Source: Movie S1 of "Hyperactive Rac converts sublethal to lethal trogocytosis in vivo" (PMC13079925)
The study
Drosophila egg chambers contain large germline nurse cells and an oocyte, surrounded by somatic follicle cells. Border cells are a small group of migratory follicle cells. The authors alter the activity of the small GTPase Rac in border cells and use live and fixed imaging to study how border cells interact with the nurse cells.

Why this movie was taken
It is the control for a companion movie of border cells expressing constitutively active Rac. Here slboGal4 drives UAS-LacZ, a control transgene (label "LacZ"). Green: border cell membranes (slbo4x-PH-EGFP, a PLCδ PH domain fused to EGFP). Magenta: nurse cell membranes (UMAT-Lyn-TdTomato, a membrane-targeted tdTomato expressed from a germline-specific promoter). Single panel; each frame is a single z-slice, so structures can leave the focal plane. One frame every 3 min; the printed clock runs from 0 to 90 min. Scale bar 20 µm. The exact stage is not given in the caption.

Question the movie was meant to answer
Where are the border cell and nurse cell membrane labels relative to each other in control egg chambers, and does this change over time?

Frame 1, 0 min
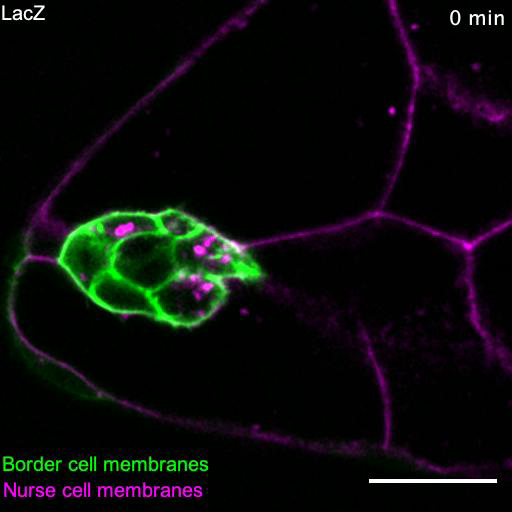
The border cell cluster has just left the anterior epithelium and is squeezing between nurse cells toward the oocyte, which lies posteriorly, outside the field. A nurse–nurse interface now spans the few micrometres between the cluster's rear and the anterior tip, so the cluster appears detached in this plane. A short, tapered protrusion from a leading cell points posteriorly, close to where another nurse–nurse interface meets the cluster.

In other work, guidance receptors reading oocyte-derived ligands raise Rac activity at the front, where actin-driven protrusions find paths between nurse cells, while E-cadherin provides grip. The motile cells carry two polar cells at their centre; the large, rounded central profile, crossed by a faint PH-EGFP band between two dark areas, is probably this pair, outlined mainly by its neighbours' PH-EGFP.

Nurse cell membrane is not confined to the cluster's surface. Bright Lyn-TdTomato puncta lie inside border cell outlines, mostly in the two front cells, with an elongated body in a cell toward the rear. Because only the germline makes this marker, border cells have probably already taken up nurse cell material, by nibbling, engulfment or vesicle uptake. A single slice cannot exclude nurse cell folds pushing into them. With LacZ leaving Rac unaltered, the movie will show how such material behaves at normal Rac activity.

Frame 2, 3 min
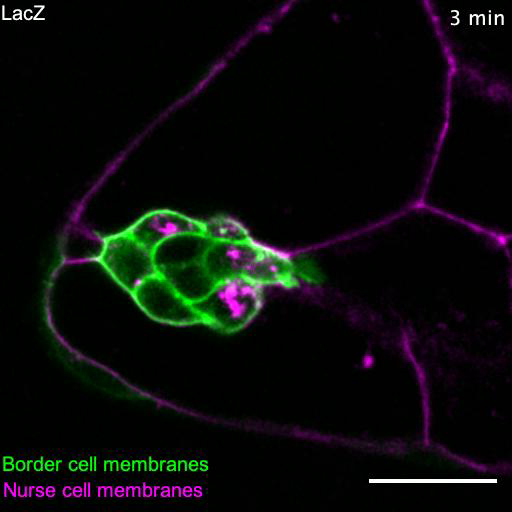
The cluster has hardly advanced in these 3 min. Most of its apparent shift is the whole egg chamber moving, because the nurse cell junctions move almost equally. The leading cell is still probing posteriorly: a faint PH-EGFP extension now reaches about 3 µm farther relative to the nurse cell junction ahead, probably a protrusion lying partly out of the slice.

The nurse cell material inside border cells persists but changes arrangement. In the lower front cell, scattered Lyn-TdTomato puncta give way to a large, bright, lobed clump, and the elongated body in the upper rear cell becomes irregular. Mobile endosomes or phagosomes clustering or fusing could do this, but a slightly different focal plane could equally reveal material already there, so this is not evidence of fresh uptake.

The faint band across the central profile has sharpened into a membrane, supporting the reading that it holds both polar cells. They show no obvious puncta, unlike several of the outer border cells that touch nurse cells.

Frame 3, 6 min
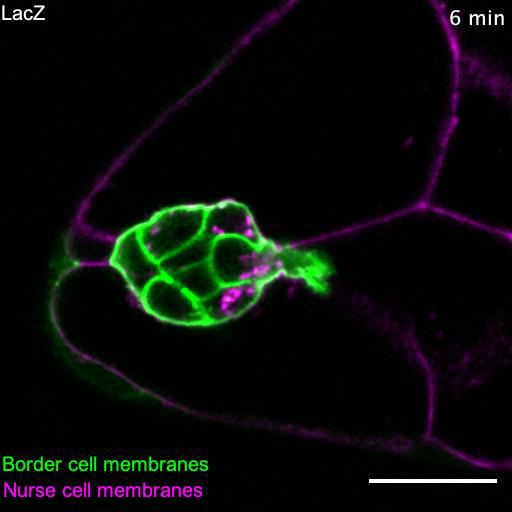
The leading border cell now holds a substantial protrusion between the nurse cells. The faint extension seen at 3 min has become a strongly PH-EGFP-labelled arm about 8 µm long, with a narrow neck and a broad, frayed tip. Its tip has gained only about 1 µm relative to the nurse cell junction ahead, so much of the change is probably the arm coming into the slice and spreading. The frayed end suggests actin-driven ruffling, while the cell bodies have yet to follow.

Nurse cell material persists in all three front cells. In the leader, Lyn-TdTomato puncta and streaks gather at the protrusion's base, ahead of a dark area that is probably the nucleus. Uptake at the front could place them there, but so could crowding of organelles around the nucleus.

The upper rear cell's bright body is nearly gone; since several cell outlines also changed, refocusing or cluster tumbling explains this better than degradation. The presumed polar cells still lack puncta.

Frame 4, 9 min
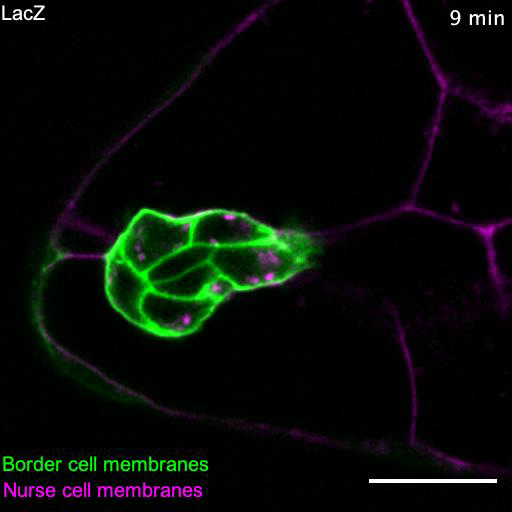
The leader is now moving its body into the path its protrusion opened. At 6 min a narrow neck joined body to tip; now the neck has widened into a tapered cell body, while the tip has not advanced relative to the nurse cell junction ahead. The upper front cell stretches alongside it. The rear has moved about 1.5 µm farther from the anterior tip, measured along the intervening nurse–nurse interface. Traction at the front and myosin contraction at the rear probably both contribute, though neither is labelled, and some reshaping may be cluster rotation.

Lyn-TdTomato remains inside several outer border cells, with a diffuse patch and brighter puncta in the leader. The lower front cell's large clump is missing, but that cell now shows only a small profile around one punctum, so it has probably left the slice; this is not evidence of degradation. Likewise, the punctum newly visible in the lower rear cell need not be fresh uptake. The paired, presumed polar cells remain clear.

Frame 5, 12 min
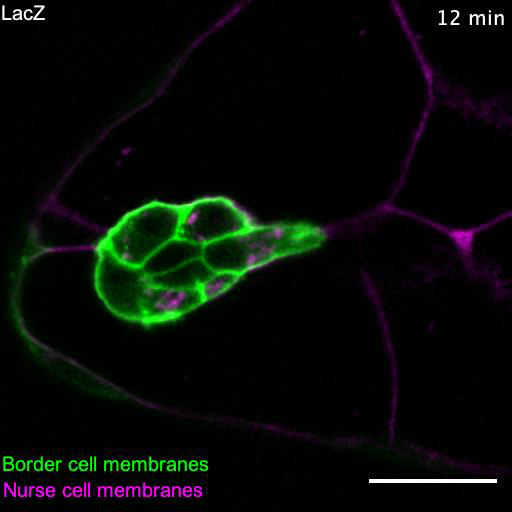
The leader is advancing again, and the cluster is following more slowly. Relative to the nurse cell junction ahead, the leader's tip has gained about 4 µm in 3 min, while the rear has moved only a little over 1 µm from the anterior tip, so the cluster is elongating. The frayed front has become a smooth wedge aimed along the nurse–nurse interface, as if probing had settled into one path. The upper front cell has instead rounded up and lost its forward taper. In other work, the lead cell restrains protrusion in followers through E-cadherin-transmitted tension and Rac; that could apply here, but so could cluster rotation.

Lyn-TdTomato stays in the leader between nucleus and protrusion, even as the cell stretches. The lower front cell reappears with several bodies, supporting its earlier loss from the slice. The lower rear cell's single punctum is now a lobed clump, but its outline changed too, so clustering and refocusing both remain possible. The presumed polar cells remain clear.

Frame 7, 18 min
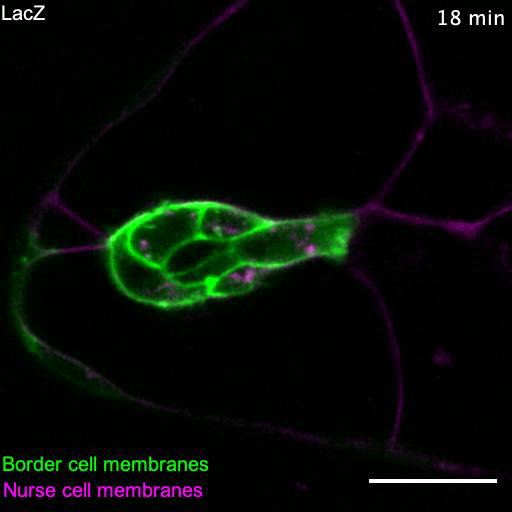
The leader keeps advancing, and the whole cluster streams out behind it. Its tip has closed the gap to the nurse cell junction ahead from about 10 to 2-3 µm over 6 min. The tip itself accounts for roughly two-thirds of that; the junction shifted back toward the cluster, unlike its neighbours, perhaps because the leader pulls on it, though slice tilt could do the same.

The smooth wedge I took as settling on one path was brief: the front has flared into a blunt, ruffled edge about 7 µm wide, near where nurse cell interfaces converge. In other work, border cells favour such junctions because less adhesion must be unzipped there. The rear has moved about 2 µm, so the cluster is longer and narrower.

The leader's Lyn-TdTomato puncta travelled forward with it, as internalised cargo would. The lower rear cell's clump faded, but degradation and defocus are indistinguishable. The presumed polar cells remain clear.

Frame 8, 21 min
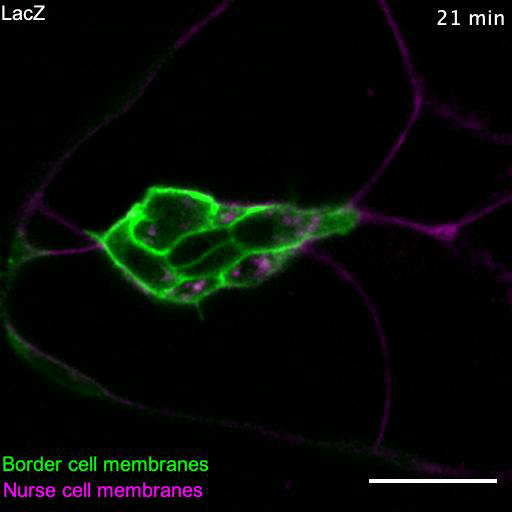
The leader has threaded its front into the nurse cell junction ahead. Its tip gained nearly 3 µm relative to the egg chamber, closing the remaining gap, and the broad, ruffled edge has become a process about 4 µm wide. A second nurse–nurse interface now meets the leader's flank well behind the tip, so the tip has probably passed between new neighbours, although a tilted slice could exaggerate this. The dark area, probably the nucleus, and the Lyn-TdTomato puncta ahead of it moved forward together.

The followers rearranged more than they advanced: the rear edge moved by less than 1 µm and trails a short spike along the interface behind, the upper rear cell bulges outward, and the upper front cell has shrunk to a small profile. This suggests cluster rotation. A thin, filopodium-like spike also points sideways into a nurse cell.

A small lower profile beside the rear cell now holds a bright Lyn-TdTomato clump, so what I called fading at 18 min was more likely defocus than degradation, and two cells may have looked like one. The presumed polar cells remain clear.

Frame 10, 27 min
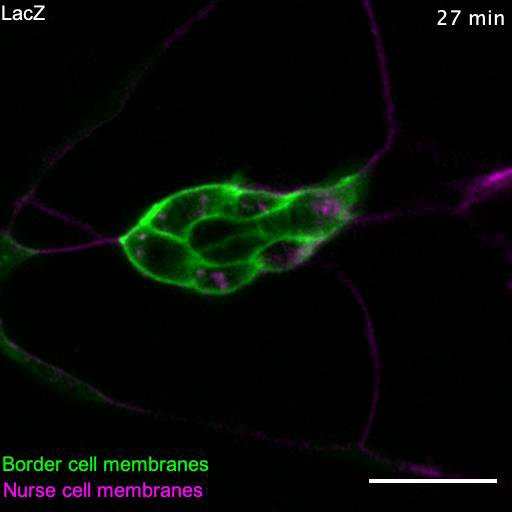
The cluster's rear is catching up while the leader widens its opening. Relative to the egg chamber, the rear gained about 6 µm and the tip about 3 µm, mostly in the first 3 min, so the cluster has shortened slightly. The bulging upper rear cell has flattened into a streamlined, tapered rear. Rear contraction probably contributes, alongside cell rearrangement.

The leader's narrow process has broadened to about 7 µm. Two nurse–nurse interfaces that nearly met at its tip now join opposite corners of its front, as if the leader is wedging the junction apart. The sideways spike has gone, so it was only brief probing.

Lyn-TdTomato puncta in the leader remain forward, now as a compact clump. The lower cell's clump persists throughout, favouring stable internal cargo, and both rear cells show puncta too. The lower front cell looks more diffuse, probably from an oblique slice. The presumed polar cells stay clear, though their boundary with the leader is now faint.

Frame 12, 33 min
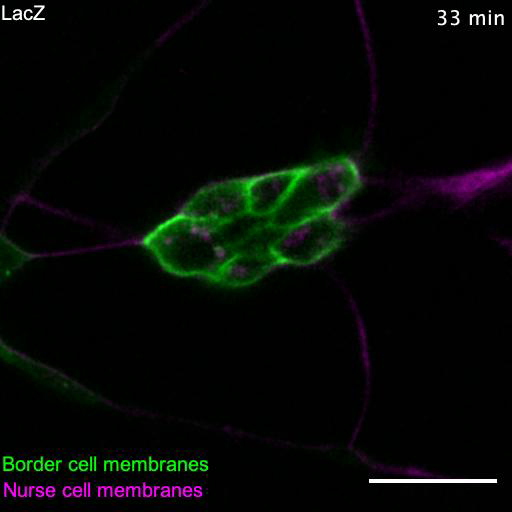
The cluster is compacting: its rear keeps moving while the leader's front almost stalls. The rear gained a little over 4 µm from the anterior tip at a steady pace, whereas the front advanced about 1 µm relative to the egg chamber. A brief, thin extension along a nurse–nurse interface is gone, leaving the leader smooth and blunt; it may have retracted or left the slice. The lower front cell has drawn nearly level, and Lyn-TdTomato outlines the notch between the two. Follower traction could explain this, as could cluster rotation.

Rotation gains support at the rear: the upper rear cell no longer reaches the trailing point, which the lower rear cell now forms alone. The presumed polar cells' outlines have blurred, indicating slice tilt too.

Nurse cell material remains inside all the outer cells. The leader's compact clump has spread into several bodies, and the rear cell's puncta now lie around its dark, probably nuclear, area, consistent with mobile internal cargo, although refocusing prevents judging new uptake.

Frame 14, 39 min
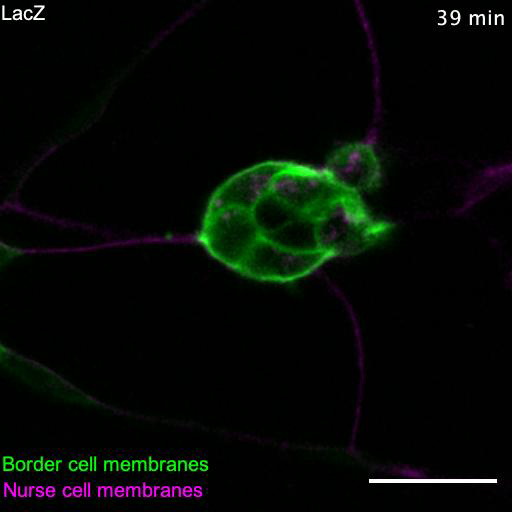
The front cells appear to be swapping roles as the cluster rounds up. The lower front cell, level with the leader at 33 min, first puts out a thin spike along a nurse–nurse interface and now carries a strongly PH-EGFP-labelled protrusion, its tip about 8 µm farther on. The former leader is a rounded profile at a side junction between nurse cells, with no forward protrusion in this slice. Competing Rac-driven fronts could produce such a switch, as could cluster rotation; the former leader may also be cut obliquely.

The rear advances fastest, about 9 µm at a nearly steady pace, probably by contraction plus traction from ahead. A PH-EGFP speck stays almost in place on the interface behind it, perhaps membrane shed from the retreating edge.

Lyn-TdTomato puncta persist in both front cells and several followers. The presumed polar cells are sharp again and clear, so their earlier blurring was optical. The nurse cell membrane ahead has receded from view, so slice tilt remains likely.

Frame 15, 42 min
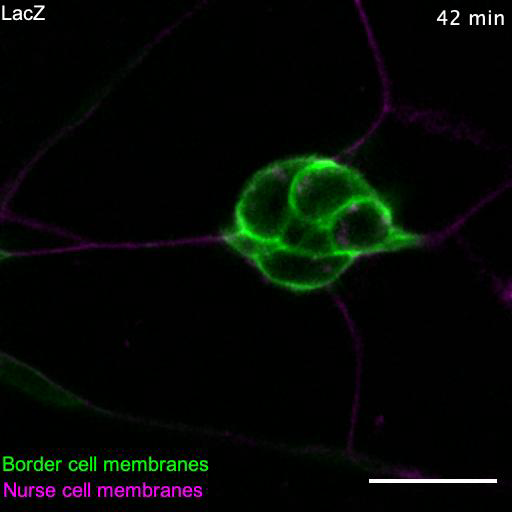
The new front has taken hold as the cluster's leading edge, and the whole group moves with it. Relative to the egg chamber, the protrusion's tip gained about 5 µm and now meets the nurse–nurse interface ahead, while the rear gained about 4 µm and narrowed to a thin tail on the interface it is leaving. The protrusion tapers from beside the rounded front cell; whether that cell or a neighbour owns it is unclear in one slice.

The former leader's rounded profile is gone from the side junction, and a continuous nurse–nurse interface runs from there to the cluster's flank. It probably withdrew, letting nurse cells re-appose, but the cell may have rotated out of plane.

The presumed polar cells show only small profiles while outer cells look larger, so the slice has shifted or the cluster has turned. The fewer, fainter Lyn-TdTomato puncta, still present in several outer cells and lining the front cell's interior, are therefore not evidence of degradation.

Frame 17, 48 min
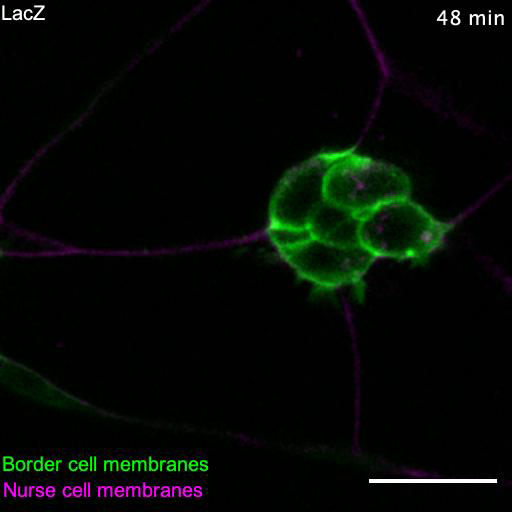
The front cell is pouring its body into the protrusion. At 42 min its ownership was unclear, but the protrusion then became continuous with the rounded front cell, which now fills it almost to the tip. Relative to the egg chamber, the tip gained about 4-5 µm, mostly late, while the rear gained about 7 µm, mostly early, as its thin tail gave way to a blunt edge. Such staggered advance fits tail release followed by renewed pushing. Faint PH-EGFP wisps beside the interface behind may be retraction fibres.

Short, frayed protrusions now extend sideways from the lower follower, near a nurse–nurse interface, and from the front cell's flank. Thus, even with normal Rac, protrusion is biased forward but not exclusive to the tip.

A bright Lyn-TdTomato body appeared in the protrusion's base and remains there as the cell fills in, with fainter puncta behind its dark, probably nuclear, area. Cargo moving forward, local uptake or refocusing could explain it. The presumed polar cells, better resolved again, remain clear.

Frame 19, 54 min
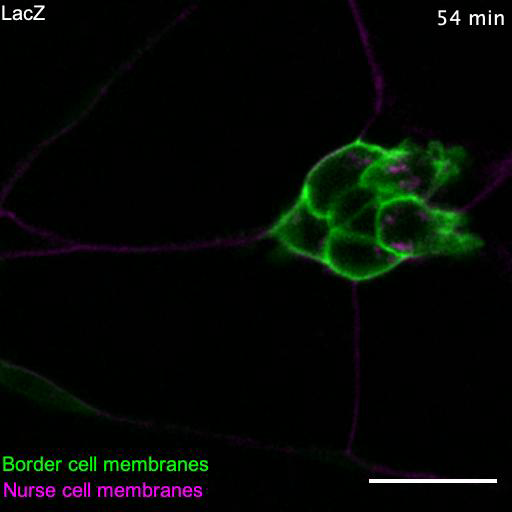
Two front cells now protrude at once, one on either side of the point where the nurse–nurse interface ahead meets the cluster. The lower front cell, previously tapering to one point on that interface, has opened into a forked, frayed front whose tip gained about 4-5 µm, nearly all after 51 min. The smooth upper front cell first shows a faint fringe of PH-EGFP, then ruffles with looped edges, reaching about 9 µm farther. Both may be sampling alternative paths through Rac-driven actin, although the shifted nurse cell junction above shows that the slice has changed too.

The rear makes no net progress: its blunt edge has become a tapered tail, so the cluster lengthens, probably while the tail remains attached. The lower follower's sideways protrusions are gone, consistent with brief probing.

Lyn-TdTomato is brighter in the upper front cell. The lower one has lost its protrusion-base body but holds a clump at its rear edge; transport or refocusing could explain this. The presumed polar cells remain clear.

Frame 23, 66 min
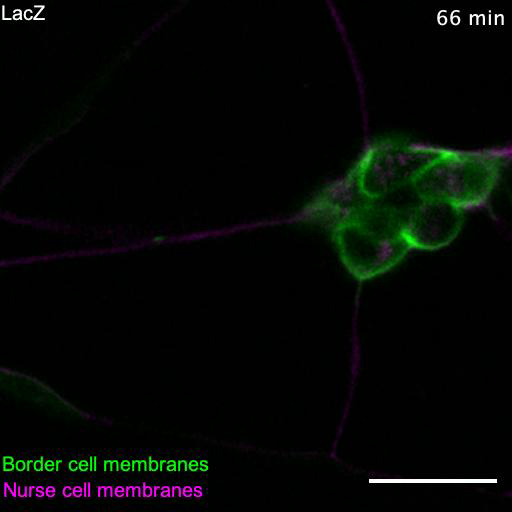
The two competing fronts have resolved in favour of the upper front cell. It extends smoothly toward the thick nurse–nurse interface ahead, then fills that path with its body; its broad tip ends about 7 µm farther relative to the egg chamber, with little gain after 63 min. At 57-60 min a nurse cell lobe about 5-6 µm across is cupped between the two fronts, but by 63 min the upper cell occupies the space and no such lobe lies inside a border cell, so the fronts probably straddled it rather than engulfed it. The lower front cell's fork shrinks to one point, then disappears, leaving a rounded cell. Rac-dependent competition between protrusions could produce this, though one slice cannot prove retraction.

The rear ends in a tail whose tip lies 2-3 µm farther back at 60 than at 57 min, then 5 µm ahead at 63 min and 3 µm more by 66 min. Release of an anchored tail would allow this, but the tail passing into and out of the slice would exaggerate it. A PH-EGFP speck remains on the interface far behind, supporting shed membrane.

Lyn-TdTomato edges the new leader and persists inside the outer cells. The lower front cell's bright clumps fade while a clump appears in the lower follower, but the presumed polar cells' boundaries blur too, so refocusing prevents inferring degradation, transfer or uptake.

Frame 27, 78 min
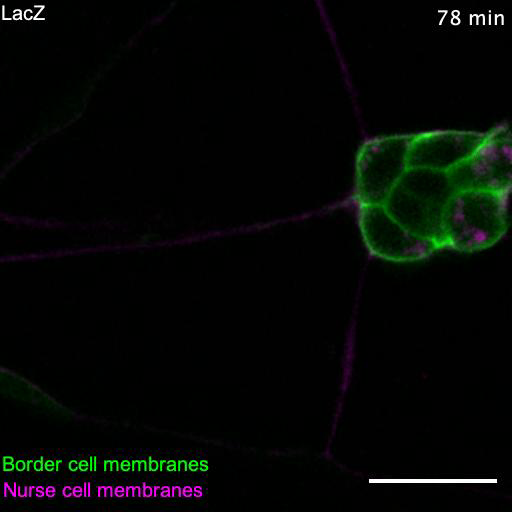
The rear has caught up and the cluster moves forward as a compact block. The blurred tail is gone by 69 min, the trailing edge gaining about 5 µm, consistent with release plus refocusing; it slows until 75 min, then gains 2-3 µm more. The lower front cell advances about 8 µm relative to the egg chamber. The leader's tip leaves the field, so its progress is unknown.

Nurse–nurse interfaces now meet the blunt rear at its two corners and between the two rear cells. The lower corner briefly draws into a spike along its interface, then the upper into a short point. Probing or adhesive tethers giving way could cause either.

Lyn-TdTomato bodies become bright in the lower front cell at 72 min and persist, making defocus more likely than degradation for their earlier fading. They cluster inside, away from its outline, as internalised cargo would. The leader is also loaded, the upper follower holds little, and the presumed polar cells remain clear.

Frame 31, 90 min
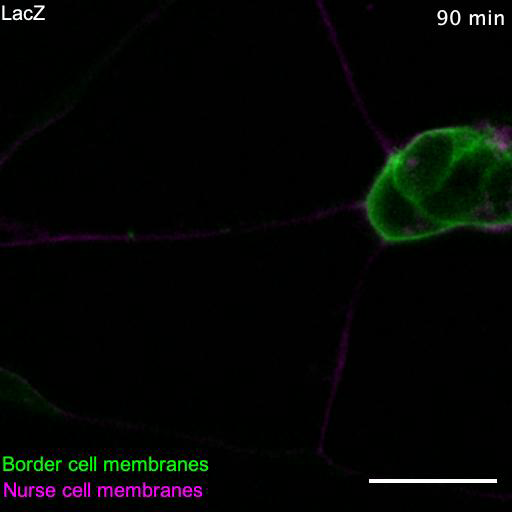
The cluster is re-sorting its rear as it moves posteriorly. At 81 min the two rear cells bulge around a notch where Lyn-TdTomato is concentrated, as if nurse cell membrane is tucked between them. The upper one then draws forward, while the lower one spreads across the back; by 90 min it forms the trailing edge almost alone. The rear gains about 3 µm relative to the egg chamber, mostly by 84 min. Blurred PH-EGFP behind the lower cell at 84-87 min suggests that more of it rolled into the slice, so cluster rotation probably contributes alongside contraction.

A PH-EGFP speck keeps its place on the interface far behind while the rear moves away, and a fainter one appears nearer the cluster at 90 min, again consistent with shed membrane.

Lyn-TdTomato puncta persist in both rear cells. Bright bodies crowd the upper front cell still in view at 84-87 min and show less at 90 min, when central boundaries blur, so neither gain nor loss can be judged. Over 90 min, outer border cells repeatedly contain nurse cell-derived membrane, while nurse cells stay smooth and intact around them. Uptake at normal Rac activity remains likely, but no engulfment event was clearly captured.

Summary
Border cells migrate as a cohesive group: outer cells crawl between nurse cells around two presumed polar cells. In other work, oocyte-derived cues raise Rac activity at the front to drive protrusion, and E-cadherin provides grip.

From 6 to 12 min a leader extends an arm along a nurse–nurse interface and fills it with its body, then enters and widens a nurse cell junction by 27 min. The front and rear often advance out of step. By 39 min another front protrusion takes over; two compete at 54 min, briefly cupping a nurse cell lobe between them, and the upper one prevails by 66 min. Cluster rotation probably contributes to these exchanges; running and rotating modes are both known in border cells (PMC5382290). The rear draws out a tail by 60 min and jumps forward about 5 µm by 63 min, part release and perhaps part refocusing. The cluster's front leaves the field from 72 min. Relative to the egg chamber, the rear travels roughly 55-60 µm in 90 min. Nurse cells re-appose behind it, and Lyn-TdTomato bodies persist inside outer border cells.

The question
The movie answers this partly. Nurse cell membrane mainly forms thin interfaces that meet and border the cluster, while PH-EGFP outlines the border cells. Discrete Lyn-TdTomato bodies also lie within outer border cell outlines throughout, often brighter than a nurse–nurse interface, whereas comparably bright bodies are very rare in nurse cell cytoplasm in this slice. They change shape, position and brightness. Nurse–nurse interfaces fade to about a third of their starting brightness, so most dimming is probably bleaching; relative to them, the cluster's content fluctuates, lowest around 42-48 min when the slice shifts and recovered by 72-78 min, with no reliable net gain or loss. Nurse cells show no obvious damage in this plane. PH-EGFP at most bodies is only about half the level at cell outlines, which favours internal cargo over nurse cell folds lined by border cell membrane, but single slices cannot exclude folds, and no uptake event was captured. Internalisation at normal Rac activity is likely; this movie alone cannot say how active Rac changes it.

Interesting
1. The central, presumed polar cells lack nurse cell puncta while outer cells carry them: their brightest Lyn-TdTomato signal is typically about a tenth of that in outer cells. Polar cells do not touch nurse cells (PMC5382290), so uptake may require contact, or migratory fate. Confidence is good for the difference, moderate for the explanation, because cell identity is inferred. Test: z-stacks with a polar cell marker, plus endosome and lysosome markers to establish whether the material is internal.

2. The leading position changes hands, and two fronts coexist at 54 min before one prevails. Protrusions may compete for Rac activity or adhesive support, or the cluster may simply turn. Confidence is moderate that fronts change, low on mechanism. Test: volumetric tracking with a Rac biosensor and local photoactivation or inhibition.

3. PH-EGFP specks remain on the interface behind the cluster (39, 66, 90 min). From 63 to 90 min one speck, probably that left at 39 min, keeps its place while the rear moves away, so it is unlikely to be dragged on a fibre. Retraction may shed border cell membrane, possibly for nurse cells to take up. Confidence is moderate that material is left behind, low on its fate. Test: fast z-stacks, a second border cell membrane marker and correlative electron microscopy.

